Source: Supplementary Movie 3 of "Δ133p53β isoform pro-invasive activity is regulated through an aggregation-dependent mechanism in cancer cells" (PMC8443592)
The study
The authors examine Δ133p53β, a shortened natural form of the p53 protein, in human cancer cells. They ask how it is distributed inside cells and how partner proteins, including members of the related p63 family, affect it.

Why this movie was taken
It is the co-expression condition in a set of three; the companion movies show cells given each protein alone. H1299 human lung cancer cells, which have no p53 of their own, were transiently transfected with two plasmids, so a given cell may carry both, one or neither. Green is wild-type Δ133p53β fused to EGFP; red is ΔNp63α fused to mCherry; where both overlap the colour is yellow to orange. The grey background is transmitted light (DIC), showing all cells. Single panel, live time-lapse, described as 5 to 40 h after transfection. The methods give one image every 10 min for 16 or 32 h, so the exact interval here is unsure. No clock or scale bar is visible in the frames supplied.

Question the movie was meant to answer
When both proteins are expressed, how are the green and red signals distributed within cells over time?

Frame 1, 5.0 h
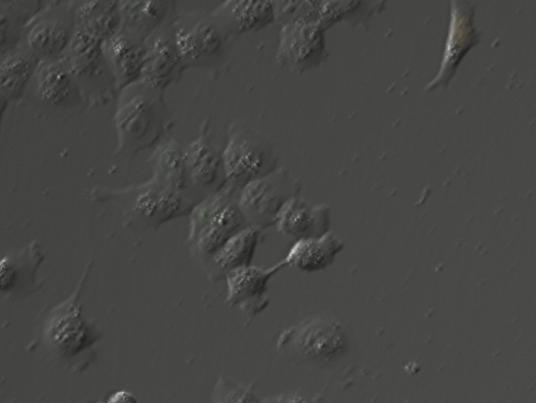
These H1299 lung cancer cells make no p53 of their own, so the tagged Δ133p53β is not mixed with endogenous full-length p53. Δ133p53β lacks p53's N-terminal activation domains and the start of its DNA-binding domain, and its β tail replaces most of the tetramerisation region. From other work, a truncated p53 core can fold poorly and self-associate, so this protein could be soluble, nuclear, or gathered into cytoplasmic assemblies. ΔNp63α keeps its DNA-binding and tetramerisation domains and is normally nuclear. Co-expression asks whether p63 and Δ133p53β end up in the same place, and whether that place is the nucleus, the cytoplasm or discrete bodies.

At 5 h, expression is only beginning: plasmids must reach the nucleus, be transcribed and translated, and the fluorophores must mature. Most cells, spread in loose epithelial-like groups with granular cytoplasm around the nucleus, show no reporter. One isolated, elongated cell already carries faint overlapping EGFP and mCherry in its body, so it probably took up both plasmids. A cell in the central cluster has a weak EGFP patch beside its granules, barely above background. No distinct foci are resolved, and the signal is too dim to assign firmly to nucleus or cytoplasm.

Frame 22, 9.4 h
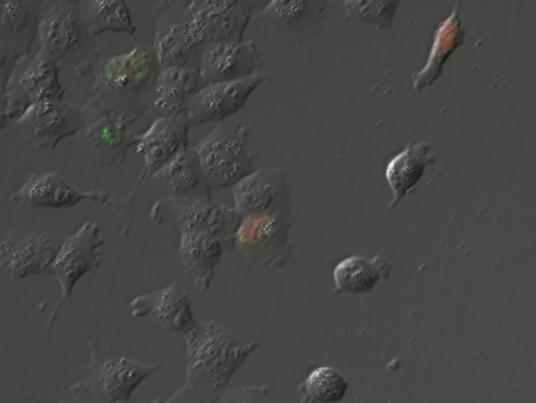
Δ133p53β is accumulating unevenly rather than filling the cells, and most cells making it also make ΔNp63α. In the upper-left cluster, one cell builds EGFP patches beside its granules; mCherry follows there from about 7.5–8 h, faint and spread through the same area. Its neighbour condenses a faint signal into a tight group of bright foci between about 6.5 and 8 h with no mCherry above background, so foci do not need detectable ΔNp63α. The truncated core probably self-associates as its concentration rises, though binding to an organelle is also possible.

The central-cluster cell proves to be co-expressing: its EGFP patch comes first, and mCherry rises from about 5.8 h. ΔNp63α now fills a compact oval beside the granules, probably the nucleus, while the brightest Δ133p53β sits at its edges, so the two overlap only partly. In the isolated cell mCherry roughly triples, in a compact, probably nuclear area, while its EGFP stays near its starting level and forms no visible foci. Its Δ133p53β is masked rather than lost.

An unlabelled cell divides, from a metaphase plate at 5.8 h to two daughters by 6.2 h, so the culture is still cycling.

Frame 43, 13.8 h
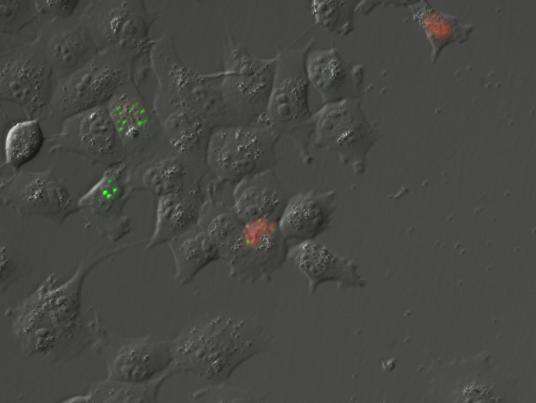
Δ133p53β is consolidating into stable, separate bodies. In the many-foci cell, broad EGFP patches resolve by about 11.7 h into a dozen or so foci: roughly a twentieth of its EGFP lay in compact foci near 8 h, and nearly a third by 12 h. The neighbour's irregular group becomes four or five brighter, rounder spots as its total EGFP more than doubles. Growth is clear, but fusion is not seen, and liquid-like and solid states cannot be told apart. The many-foci cell's bodies lie mostly within a compact area beside its granules that is filled by a faint ΔNp63α haze, possibly the nucleus; the few-foci cell still shows no ΔNp63α.

In the central cell, ΔNp63α keeps filling its oval and rises by about two-thirds, while total Δ133p53β stays flat, so its small edge spots look weaker mainly because mCherry outgrows them. Strong ΔNp63α may limit Δ133p53β accumulation or assembly, but different plasmid doses could do the same. The isolated cell rounds, elongates and spreads while its mCherry stays compact, supporting nuclear retention.

Two unlabelled solitary cells crawl in and settle against the central cluster, so the culture remains motile.

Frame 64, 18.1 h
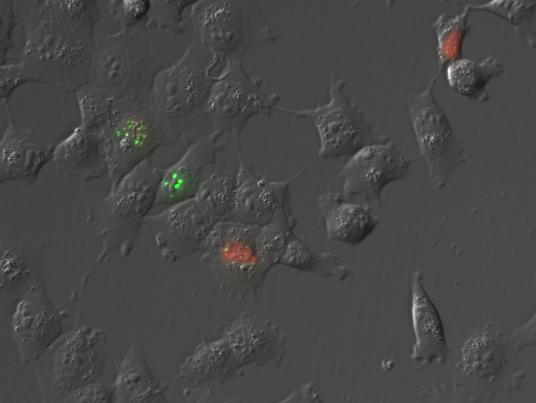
Δ133p53β assemblies now persist rather than form anew, and they coexist with a soluble pool. In the few-foci cell, the compact bodies grow brighter and, from about 15 h, dilute EGFP around them rises roughly threefold by 18 h, so synthesis probably still outpaces incorporation. This cell moves into the central cluster with its foci intact. The many-foci cell keeps a dozen or more small bodies without obvious merging, while its total EGFP levels off and its ΔNp63α haze stays faint and steady, so the two cells part company in how much Δ133p53β they accumulate.

In the central co-expressing cell, ΔNp63α stays concentrated in its compact, probably nuclear area as the cell changes shape. Small overlapping Δ133p53β spots remain, the brightest at its margin, so most ΔNp63α is not drawn into foci. Fewer visible assemblies alongside strong ΔNp63α could mean restraint by p63 or simply less Δ133p53β.

Unlabelled cells divide repeatedly: a left-edge cell by 14.2 h, a lower one from a metaphase plate at 16.7 h by 16.9 h, one in the upper-left group by 17.1 h, and the central cell's neighbour by 17.3 h, its daughters flattening by 18.1 h. None of the reporter-positive cells visibly divides, but they are too few to infer arrest.

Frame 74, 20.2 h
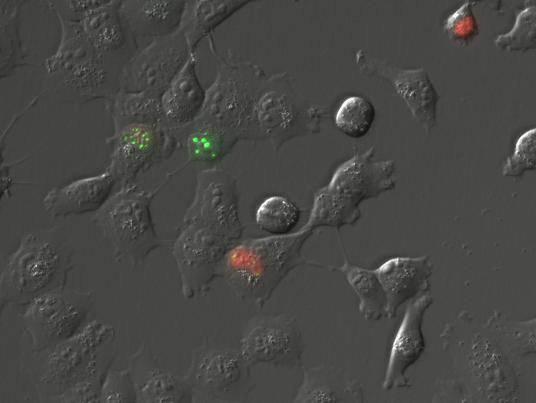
Δ133p53β and ΔNp63α now clearly share the many-foci cell's compact area. ΔNp63α rises there by about a quarter after several flat hours while the area itself contracts, so its haze looks denser between the EGFP bodies, which remain distinct and about a dozen or more in number. ΔNp63α therefore does not dissolve these assemblies at this level; colour detail is too coarse to tell whether it is enriched in them. If ΔNp63α marks the nucleus here, as is normal for it, most bodies probably lie in or over the nucleus.

The few-foci cell crawls to the upper group with its handful of large bodies intact, consistent with stable assemblies, while its EGFP haze persists. The central co-expressing cell still has broad ΔNp63α with small overlapping spots, so across these cells more ΔNp63α goes with less conspicuous foci, though plasmid dose remains an alternative.

Two unlabelled cells retract their processes and become spheres between 19.6 and 20.2 h, probably entering mitosis, although neither has yet divided.

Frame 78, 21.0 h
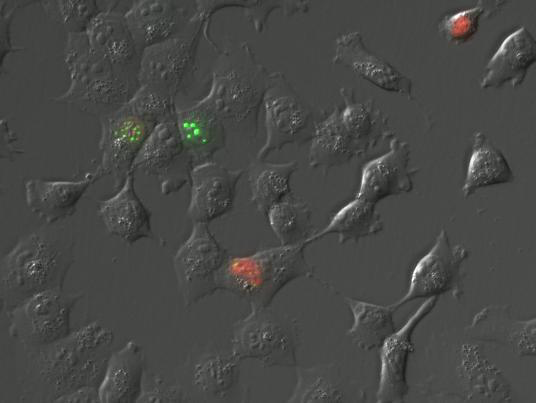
The Δ133p53β bodies hold steady while their untransfected neighbours finish mitosis. The few-foci cell keeps its large bodies within an EGFP haze, and the many-foci cell keeps its small, separate bodies amid ΔNp63α, with no clear merging or dissolution. Turnover of molecules within bodies that look stable cannot be judged here. In the central co-expressing cell, ΔNp63α still fills its compact area, and small overlapping Δ133p53β spots lie within it as well as at its edge, which fits bodies in or over a probable nucleus.

The two rounded cells were indeed mitotic: by 20.4 h one is pinched and elongating and the other has a cleavage furrow. Both are daughter pairs by 20.6 h and have largely flattened by 21.0 h, as cortical tension presumably falls and adhesions re-form. These divisions show that the culture tolerates imaging, but say nothing about cycling in reporter-positive cells, none of which divides.

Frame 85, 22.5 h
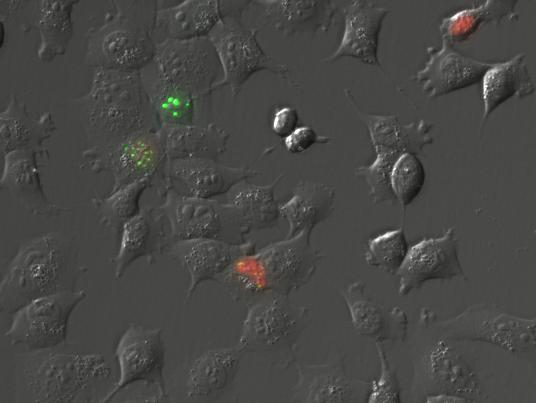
Δ133p53β bodies are carried along as their host cells move, without dispersing. The few-foci cell slips deeper into the upper group while its half-dozen large bodies shift somewhat relative to one another but show no clear merging; loose bodies, or a turning nucleus or cell, could look the same. The many-foci cell moves away from it, and its small bodies and ΔNp63α haze travel together beside the granules, as expected if most of them occupy the same compartment, probably the nucleus. The central cell keeps its broad ΔNp63α with small overlapping Δ133p53β spots. In the isolated cell, compact ΔNp63α elongates with the cell body, consistent with a deforming nucleus.

Mitosis continues among unlabelled cells. The neighbour below the many-foci cell shows a metaphase plate at 21.5–21.7 h, is two daughters by 21.9 h and then re-spreads. Another cell rounds by 22.1 h and has divided by 22.5 h. No reporter-positive cell divides.

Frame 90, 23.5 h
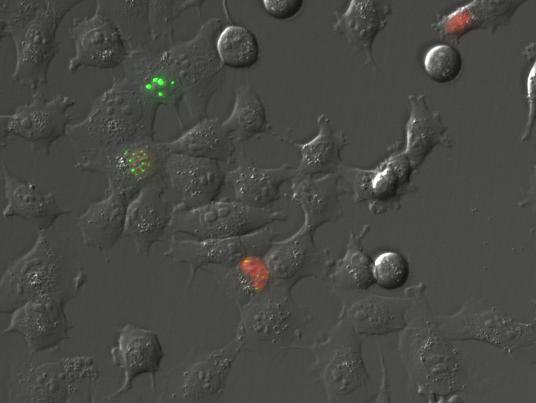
Δ133p53β and ΔNp63α keep their separate arrangements, so this hour shows persistence rather than new assembly. The few-foci cell retains about half a dozen large Δ133p53β bodies within a compact EGFP haze. Some now lie so close together that they may be touching, but fusion cannot be established. The many-foci cell's small bodies still sit in a weak ΔNp63α haze without coalescing. In the central co-expressing cell, ΔNp63α takes on a smooth bean shape whose hollow faces the granules. This fits a nucleus indented by the crowded perinuclear cytoplasm, and small overlapping Δ133p53β spots remain within it and at its edge.

Unlabelled cells continue to cycle. In the right-hand group, one shows a probable metaphase plate at 22.7 h, is two daughters by 23.1 h and begins flattening against its neighbours. The pair born by 22.5 h re-spreads and moves apart toward the central cluster. Several others become spheres, including the isolated ΔNp63α cell's neighbour; they are probably entering mitosis but have not divided.

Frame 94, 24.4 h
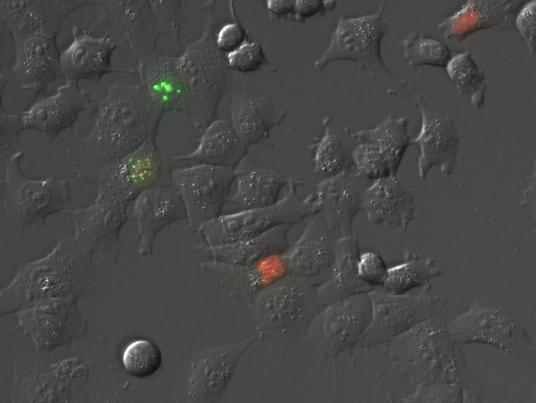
The reporter-positive cells hold their patterns while a burst of divisions passes through their unlabelled neighbours. The spheres flagged earlier were indeed mitotic: the isolated ΔNp63α cell's neighbour and the sphere at the upper edge are daughter pairs by 23.8 h, the one beside the central cluster by 24.0 h, and the one near the few-foci cell by 24.2 h. The earliest pair elongates and separates by 24.4 h as it begins to re-spread. A solitary lower cell retracts into a sphere from 24.0 h, probably entering mitosis.

In the central co-expressing cell, the ΔNp63α area loses its bean-shaped hollow and becomes compact and blocky, so the indentation was temporary, as expected of a nucleus deformed by its crowded surroundings. Small overlapping Δ133p53β spots remain scattered through it. The many-foci cell still shows discrete Δ133p53β bodies within weak ΔNp63α. In the few-foci cell, the largest bodies crowd together, but fusion remains unproven.

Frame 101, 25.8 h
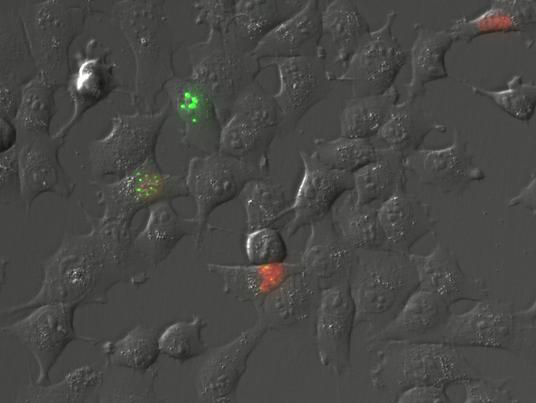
Δ133p53β bodies in the few-foci cell turn together as a set, by roughly 60° over this interval with their mutual spacing largely kept, so they probably share one support, perhaps a rotating nucleus or the whole cell interior. Soluble Δ133p53β is not confined with them: as the cell spreads a thin lobe downward from about 25 h, dilute EGFP fills it while the bright bodies stay in the compact perinuclear area. A mobile pool thus probably reaches the cytoplasm, with the assemblies held elsewhere. The largest bodies touch without proven fusion. The many-foci cell keeps its small Δ133p53β bodies amid weak ΔNp63α.

In the central co-expressing cell, ΔNp63α's blocky area becomes a notched wedge, again hollowed toward the granules, as an unlabelled neighbour rounds against it from about 25.4 h. Pressure from that neighbour, probably entering mitosis, may deform the nucleus, though the cell's own cytoskeleton could do so too.

The solitary lower sphere was mitotic: it divides by 24.8 h, its daughters bleb, then re-spread by 25.4 h. A cell near the few-foci cell rounds by 24.8 h and divides by 25.4 h, but its daughters still bleb, piled together, at 25.8 h.

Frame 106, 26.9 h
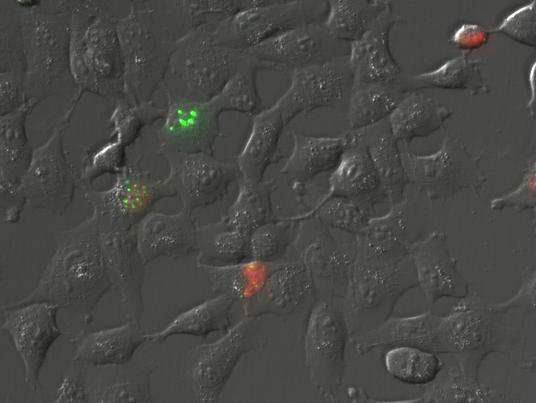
Δ133p53β bodies in the few-foci cell keep turning as a set, by a further 70° or so in the same direction, as the cell draws in its downward lobe and broadens; some bodies look elongated or touching, while the dilute EGFP pool still surrounds them. The many-foci cell keeps separate small bodies, most amid weak ΔNp63α but one or two beside the granules, just outside ΔNp63α's area and so possibly cytoplasmic.

The sphere against the central co-expressing cell was mitotic: it shows a metaphase plate at 26.0 h, is two daughters by 26.5 h and has flattened by 26.9 h. ΔNp63α nevertheless stays in a hollowed crescent, so pressure from that neighbour alone cannot maintain the indentation; the cell's own granule-rich cytoplasm or cytoskeleton is more likely.

An unlabelled neighbour of the many-foci cell retracts from 26.0 h, divides by 26.5 h, and its daughters then elongate.

The isolated ΔNp63α cell contracts into a small, tethered body. Its mCherry stays compact toward one side, without the cell-wide dispersal expected after nuclear-envelope breakdown, so retraction or stress fits better than mitosis. A weakly ΔNp63α-positive cell also enters at the right edge.

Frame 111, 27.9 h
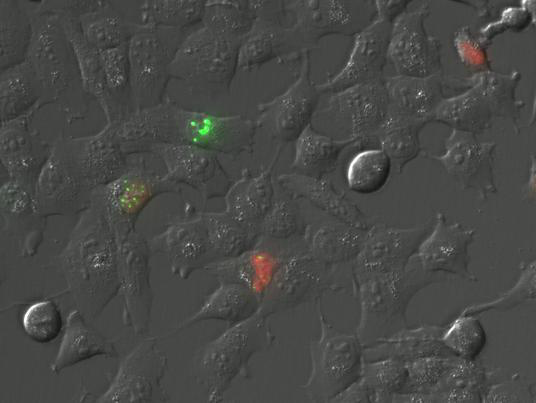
Δ133p53β in the few-foci cell stays mostly in bright bodies, while its dilute pool follows the cytoplasm as the cell spreads a broad sheet to one side. The largest bodies pack into a nearly continuous curved group by 27.9 h, beside smaller separate ones. Fusion is possible, but simple contact or overlap in depth would look the same. The many-foci cell keeps its discrete bodies amid weak ΔNp63α, and ΔNp63α in the central cell remains a notched wedge with small overlapping spots. A left-edge cell shows faint EGFP around its granules by about 27.5 h, from late expression or entry into view.

The isolated ΔNp63α cell loses its tether and re-elongates without dividing, its mCherry still compact, which supports retraction rather than mitosis. Its unlabelled neighbour rounds and divides by 27.7–27.9 h, so contact with a cell preparing for division may have contributed. Another unlabelled cell divides by 27.3 h and its daughters flatten; three more round up, probably entering mitosis.

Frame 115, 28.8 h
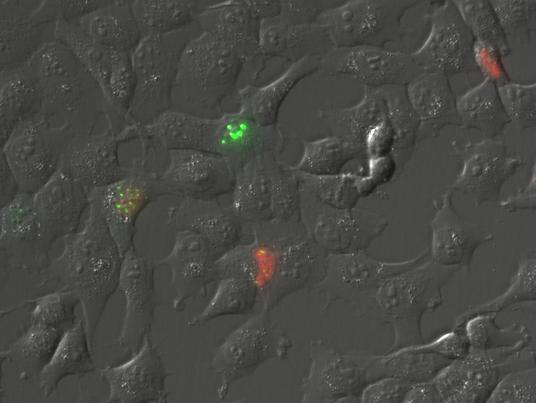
Δ133p53β bodies in the few-foci cell loosen from their crowded arc as the cell draws in its broad sheet. By 28.3 h, rounded bodies are again distinct around a larger, lobed central mass, so much of the earlier continuity was contact or overlap rather than complete fusion; the central mass could still be partly merged. The dilute EGFP pool retracts with the cytoplasm, supporting a mobile fraction outside the bodies.

The many-foci cell keeps small, separate bodies amid weak ΔNp63α. In the central cell, ΔNp63α narrows from a wedge to a crescent hollowed toward the granules, with a persistent overlapping spot near one end, consistent with a reshaped nucleus. Faint EGFP in the left-edge cell now looks grainy beside its granules, possibly early assembly.

The three unlabelled spheres were mitotic: they are daughter pairs by 28.1, 28.3 and 28.5 h, and the first pair has largely re-spread by 28.8 h. No reporter-positive cell divides.

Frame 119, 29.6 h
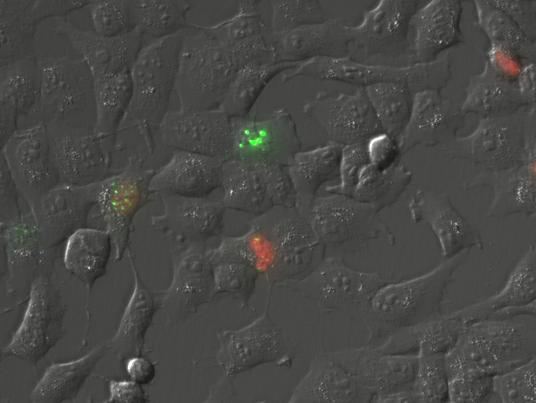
Δ133p53β in the few-foci cell holds one arrangement for most of an hour: separate round bodies around a curved, lobed central mass. The mass does not relax into a sphere as a freely flowing droplet might, so it is probably touching bodies or a slow, gel-like assembly. Meanwhile the cell spreads a thin sheet to one side from about 29.2 h, and the dilute EGFP pool extends into it without the bodies, again separating a mobile fraction from the assemblies.

The many-foci cell's small Δ133p53β bodies stay scattered through the ΔNp63α area. The central cell's ΔNp63α crescent broadens slightly but keeps its overlapping spot near one end. Grainy EGFP persists in the left-edge cell, supporting early assembly there.

Among unlabelled cells, a lower one rounds from 29.0 h and is two bodies by 29.6 h. Another beside the many-foci cell retracts on a thin tether, possibly entering mitosis. Of the two rounded cells right of the few-foci cell, one flattens while the other stays spherical; if sisters, they re-adhere at different rates.

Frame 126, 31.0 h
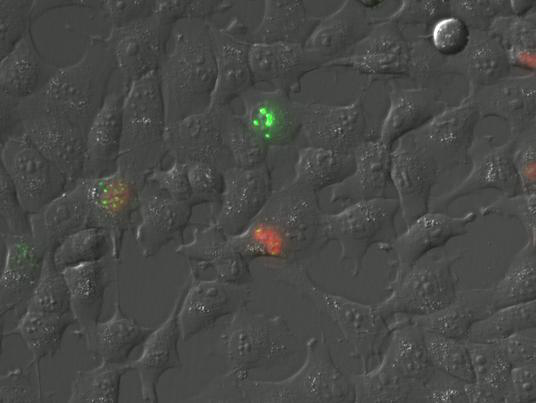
Δ133p53β bodies in the few-foci cell turn together again, now in the opposite direction. After 30.0 h the curved mass swings from below the round bodies to one side, and the outlying body moves around in the same direction, about 70° in all by 31.0 h, with their spacing largely kept. This again suggests one shared support. Nuclear rotation, known in cultured cells, would explain it, though rotation of the whole cell interior would look similar. The curved mass still does not round up. The dilute EGFP pool follows the cytoplasm as the cell draws in its sheet and becomes more compact.

The many-foci cell keeps its bodies within weak ΔNp63α, while the central cell's ΔNp63α returns to a wedge notched by granules. The isolated ΔNp63α cell slides almost out of view at the right edge, still undivided.

The tethered unlabelled cell was mitotic: it and a cell nearer the few-foci cell are daughter pairs by 30.4 h, largely flattened by 31.0 h. A new sphere near the upper right, probably mitotic, remains undivided.

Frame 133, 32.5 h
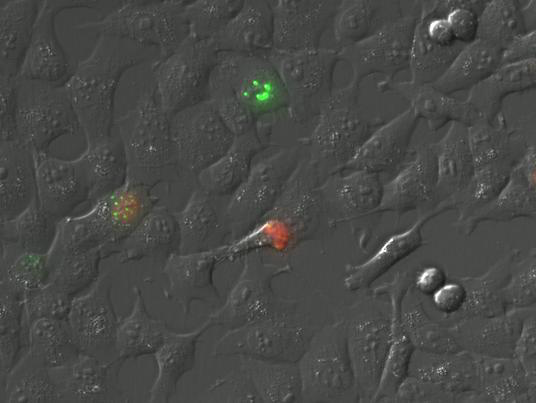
Δ133p53β bodies in the few-foci cell swing back together: between about 31.5 and 32.5 h the set turns some 75°, undoing the previous swing, as the curved mass moves from beside the round bodies toward beneath them and the outlying body circles the same way. This reversal supports a shared support, probably a nucleus turning back and forth, although the whole cell interior could turn too. The mass still does not round up.

The central co-expressing cell draws its body into a narrow, granule-filled taper, leaving ΔNp63α compact at the opposite end. The notch shallows and overlapping spots become harder to see by 32.5 h, so change of shape or depth is likelier than dissolution. The many-foci cell keeps its small Δ133p53β bodies amid a gradually rising ΔNp63α signal.

The upper unlabelled sphere was mitotic: it pinches by 31.5 h and is two daughters by 31.7 h, which remain round at 32.5 h, slower to re-adhere than earlier pairs. A lower-right cell rounds by 32.1 h and divides by 32.5 h. No reporter-positive cell divides.

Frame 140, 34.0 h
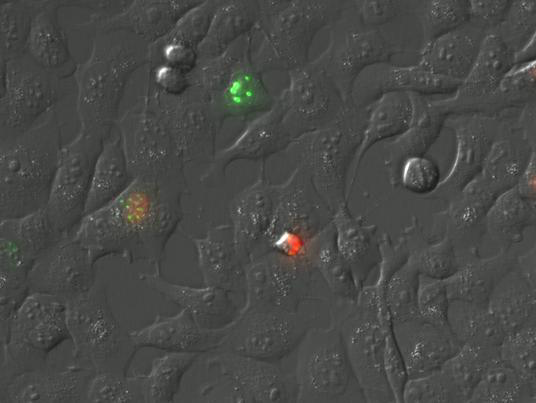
The central co-expressing cell collapses. Between 32.5 and 32.7 h it pulls in its granule-filled taper and becomes a small, knobbly body, then shrinks and smooths without re-spreading by 34.0 h. ΔNp63α stays compact on one side rather than dispersing through the cell, so this is not ordinary mitotic rounding. Detachment or early death is more likely, although strong ΔNp63α cannot be named as the cause from one cell. Its mCherry brightens by about half as its area halves, with the total unchanged, so the protein is condensed rather than newly made. Any Δ133p53β spots are now hard to see.

In the few-foci cell, the Δ133p53β bodies do not stop where they began but turn on, by roughly another 140° in the same direction, carrying the curved mass from beneath the round bodies to their side. This is sustained turning rather than simple rocking, and again fits a rotating nucleus. The many-foci cell spreads, yet most of its Δ133p53β bodies and its ΔNp63α stay together.

Both earlier unlabelled daughter pairs flatten by 33.3 h. A neighbour of the few-foci cell rounds by then and divides by 34.0 h, while another becomes a sphere, probably entering mitosis.

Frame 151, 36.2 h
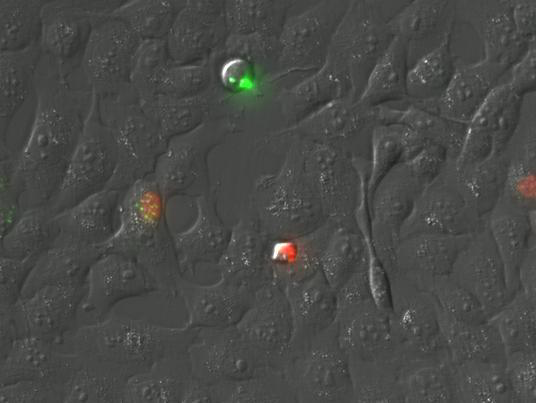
The few-foci cell rounds up, probably the first reporter-positive cell here to enter mitosis. After its bodies turn rapidly through a further 130° or so by 34.6 h, it retracts between 35.0 and 35.4 h into a smooth sphere like those of its dividing neighbours, but it is still undivided at 36.2 h, so mitotic delay or death-related rounding remains possible. As it rounds, its largest Δ133p53β mass settles on one side while three smaller bodies move out to the rim, leaving the compact perinuclear arrangement. Nuclear-envelope breakdown would free nuclear bodies this way, with chromosomes and spindle excluding them, though rounding alone could rearrange cytoplasmic bodies. They persist as assemblies; fusion is uncertain because the cell has thickened.

The collapsed central cell stays small and refractile, with ΔNp63α still one-sided, making death likelier than temporary retraction. In the many-foci cell, ΔNp63α looks stronger and more compact, yet Δ133p53β bodies remain distinct. A strongly ΔNp63α-positive cell moves in at the right edge by 34.8 h with only faint, diffuse EGFP. The other unlabelled sphere was mitotic, dividing by 34.4 h; its daughters re-spread unequally.

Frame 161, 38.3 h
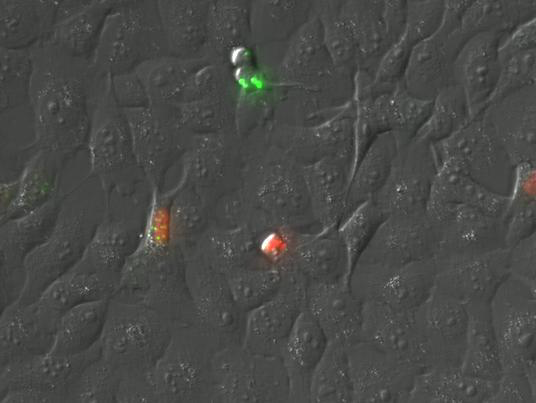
The few-foci cell finally splits, but whether by delayed, abnormal mitosis or by death-related blebbing is unresolved. It stays spherical through 37.5 h, roughly two hours after rounding, whereas most unlabelled neighbours divided within about an hour. It becomes irregularly lobed by 37.7 h and two small, refractile bodies by 38.3 h, neither yet re-spreading. The main Δ133p53β mass separates into several bodies at 37.3–37.5 h, so much of it was clustered rather than fused. Nearly all this material then lies in one body, with only a small spot in the other. If this is division, the assemblies are inherited very unequally, as expected for a few large bodies not attached to the spindle.

The many-foci cell narrows, and its ΔNp63α area becomes a slim block, probably a squeezed nucleus. Most Δ133p53β bodies stay within it, but a few sit among the adjacent granules, outside ΔNp63α's compartment, and are probably cytoplasmic. The collapsed central cell does not recover, strengthening the case for death.

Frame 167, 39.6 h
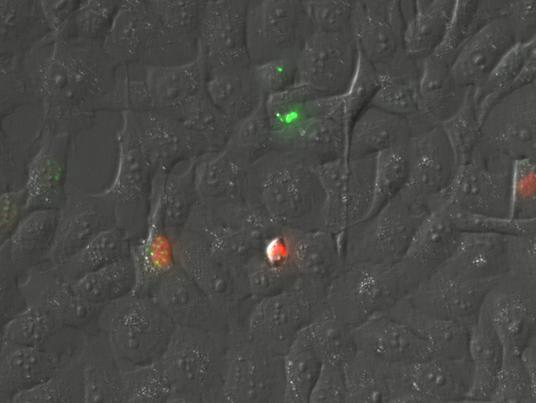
The few-foci cell completes a viable division, so the refractile pair at 38.3 h was late mitosis rather than death-related blebbing. Both bodies flatten from about 38.8 h and have rejoined the sheet by 39.2 h. Mitosis was slow, about three hours from rounding to separation, but one cell cannot show that Δ133p53β caused the delay. Inheritance is very unequal: one daughter keeps a single small Δ133p53β body, its sister nearly all the rest. In that sister, two groups on opposite sides at 38.8 h gather into one tight cluster by 39.4 h, probably as the cytoplasm reorganises around a re-forming nucleus. Lobes remain, so this is clustering rather than proven fusion. The assemblies thus outlast mitosis, but the pair's EGFP then falls, by nearly a third between 38.3 and 39.6 h, as the main cluster shrinks. Part of that may be glare lost as the cells flatten.

In the many-foci cell, the ΔNp63α block relaxes into an oval as the cell widens, consistent with a nucleus released from squeezing. Δ133p53β bodies stay distinct within it, with a few beside the granules. The collapsed central cell remains unrecovered. A left-edge cell with small Δ133p53β spots now shows faint ΔNp63α too, and a second one beside it carries both signals weakly.

